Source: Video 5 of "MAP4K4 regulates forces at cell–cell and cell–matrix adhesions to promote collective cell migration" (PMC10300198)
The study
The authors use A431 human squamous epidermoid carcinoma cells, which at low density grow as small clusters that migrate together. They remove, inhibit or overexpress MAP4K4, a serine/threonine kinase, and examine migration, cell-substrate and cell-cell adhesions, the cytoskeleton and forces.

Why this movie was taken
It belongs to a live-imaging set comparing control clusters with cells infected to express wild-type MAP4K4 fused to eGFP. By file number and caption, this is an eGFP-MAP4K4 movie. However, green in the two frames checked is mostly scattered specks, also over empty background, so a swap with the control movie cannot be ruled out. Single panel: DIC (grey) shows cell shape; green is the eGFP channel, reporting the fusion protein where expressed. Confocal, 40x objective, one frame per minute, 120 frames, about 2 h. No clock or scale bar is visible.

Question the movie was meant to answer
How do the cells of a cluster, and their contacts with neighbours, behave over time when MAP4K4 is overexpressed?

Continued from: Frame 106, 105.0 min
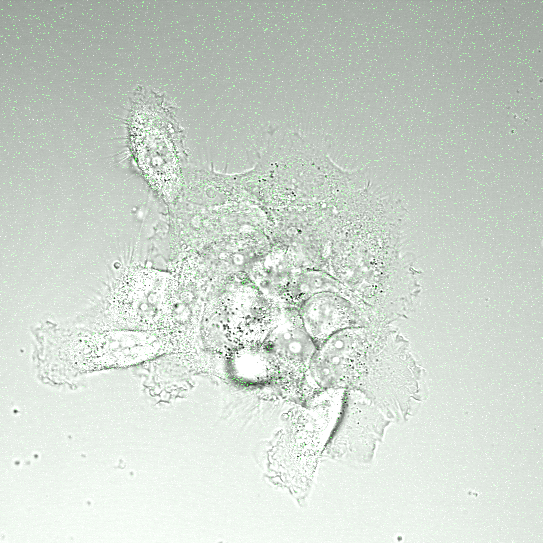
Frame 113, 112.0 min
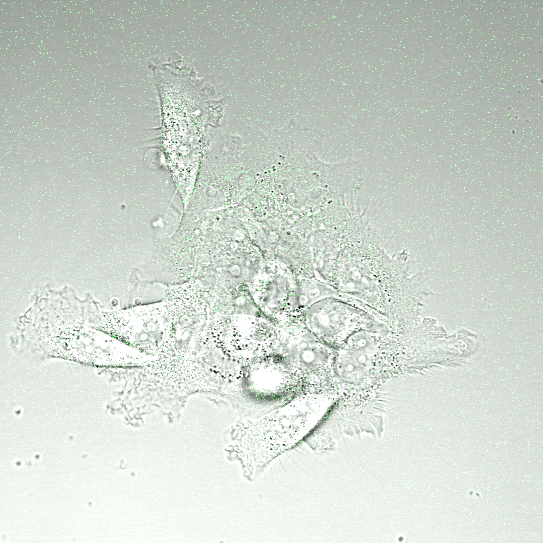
The cluster is being drawn out by several elongated cells, while its interior stretches without opening. On the flank opposite the outlier's, a broad lamella narrows from 108 min into a stalk ending in a small fan. The cell at its base shifts outward, and a straight border nearby sharpens in line with it, as expected if pull passes inward through contacts, though refocusing may contribute. The lamella beside the elongated cell instead lengthens to 107–108 min, then collapses by 110 min, another brief anchorage; the elongated cell keeps swinging beneath the cluster around its held rear.

The returning cell repolarises: its ruffling front widens along the cluster's top while its rear thins to a slender tail. Below it, the recoiled flank cell re-extends into a spindle with a taut edge, its front meeting or overlapping the visitor's lamella. Lamella also spreads along the base and over the top's concave edges, so tension there again does not prevent protrusion for long.

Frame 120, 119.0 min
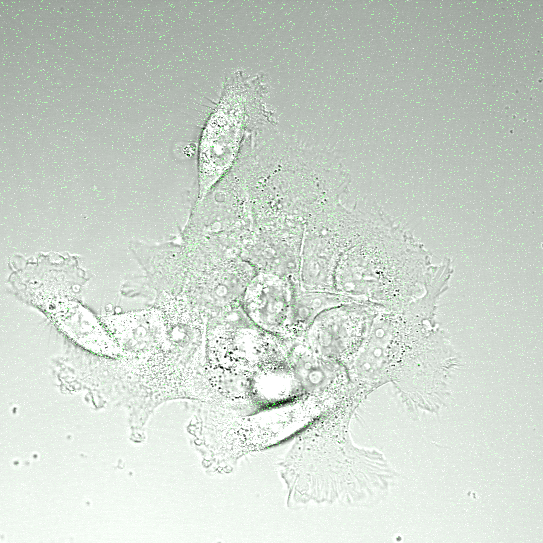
The cluster ends the movie as it began, closed inside while its edge keeps exchanging one protrusion for another. On the flank opposite the outlier's, the stalk is longest and thinnest around 114 min, forks by 116 min, then shortens as ribbed lamella broadens below it. Beside the elongated cell's rear, a ragged margin becomes a long, ribbed fan by 118–119 min, probably through renewed actin assembly with temporary anchorage. The elongated cell swings until it lies along the tall cell.

The returning cell narrows its front and shifts along the top, its slender tail still held. The visitor's front turns upward from about 116 min while its rear stays beside the flank cell, and a narrow process with a curved edge forms at the base.

Straight interior borders sharpen without gaps, consistent with transmitted tension or refocusing. The tall cell never divides, making ordinary mitosis unlikely. Rapid edge turnover alone does not point to MAP4K4, because the companion control cluster exchanges a similar share of its area each minute. More distinctive here is that neither single cell forms a broad, lasting join, whereas the control's single visitor did; with one cluster of each kind, this remains suggestive.

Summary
A431 cells in a cluster balance actin-driven protrusion and actomyosin contraction against substrate adhesions and cell-cell junctions. Here, the cluster kept its interior closed for two hours while its edge repeatedly spread, stretched and released. Early releases at 2–4 and 12–13 min left retraction fibres, and lamellae soon regrew. The outlying cell polarised away by 22–23 min and lost its thinning tether at 31–32 min. A cell returning on that side, possibly the same one, lay broadly against the flank by 80–82 min. That contact shrank and gave way at 100–101 min, leaving a narrow tail that still held at 119 min. Beneath the cluster, stalks tipped with fans grew and collapsed; the recoil at 51–52 min moved neighbouring cells inward. A second single cell reached the cluster at 74–75 min, lost its rear link at 94–95 min, and later lay against cluster lamella again. Protrusions pointed several ways, so no stable collective front formed.

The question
The movie answers partly. Peripheral protrusions were brief and often ended in recoil, while the core stayed cohesive (compare 0, 28, 49, 82 and 119 min). Contacts with peripheral cells were less secure: one tether was lost at 31–32 min, and a regained broad contact opened at 100–101 min. A swap with the control is unlikely: specks are denser over cytoplasm than over nuclei or substrate, so cells probably carry dim, unequal eGFP-MAP4K4, and the control movie lacks this channel and shows its described stable joining. Against that one control, minute-to-minute edge exchange is similar (about 4% of cluster area gained and lost). Over 10 min this outline changes more (about 17–18% against 11–12%), partly because cells come and go, and the control's lone visitor stays joined. This fits weaker peripheral contact with excess MAP4K4. In a companion recording, the fusion gathers at the contact of a detaching cell. Here, however, the departing cell was not clearly richer in eGFP than its neighbours, adhesions and forces are unlabelled, and there is one cluster per condition, so cause is not established.

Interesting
First, when the stalk recoiled at 51–52 min, the cell above it and the tall rounded cell moved inward together, the latter by about three times its usual step. One protrusion may preload several cells through their contacts. I am moderately sure of coupling, but a later collapse moved the tall cell little. Laser-cutting stalks during traction force microscopy, with and without E-cadherin, would test this.

Second, smooth concave edges were later covered by lamellae (36–37, 46 and 112 min). Tension may locally restrain protrusion until it falls, or protrusion may simply override it. The sequence is clear, the mechanism uncertain. Imaging actin and myosin while ablating the edge or locally activating Rac would discriminate.

Third, the returning cell spread against the cluster, then pulled back to a thin tail. Its contact may have lacked mature junctions, or opposing traction may have overcome them. The separation is clear; the cause and the cell's identity are not. Cell tracking with labelled E-cadherin and α-catenin, brighter eGFP-MAP4K4, and contractility inhibition would help.

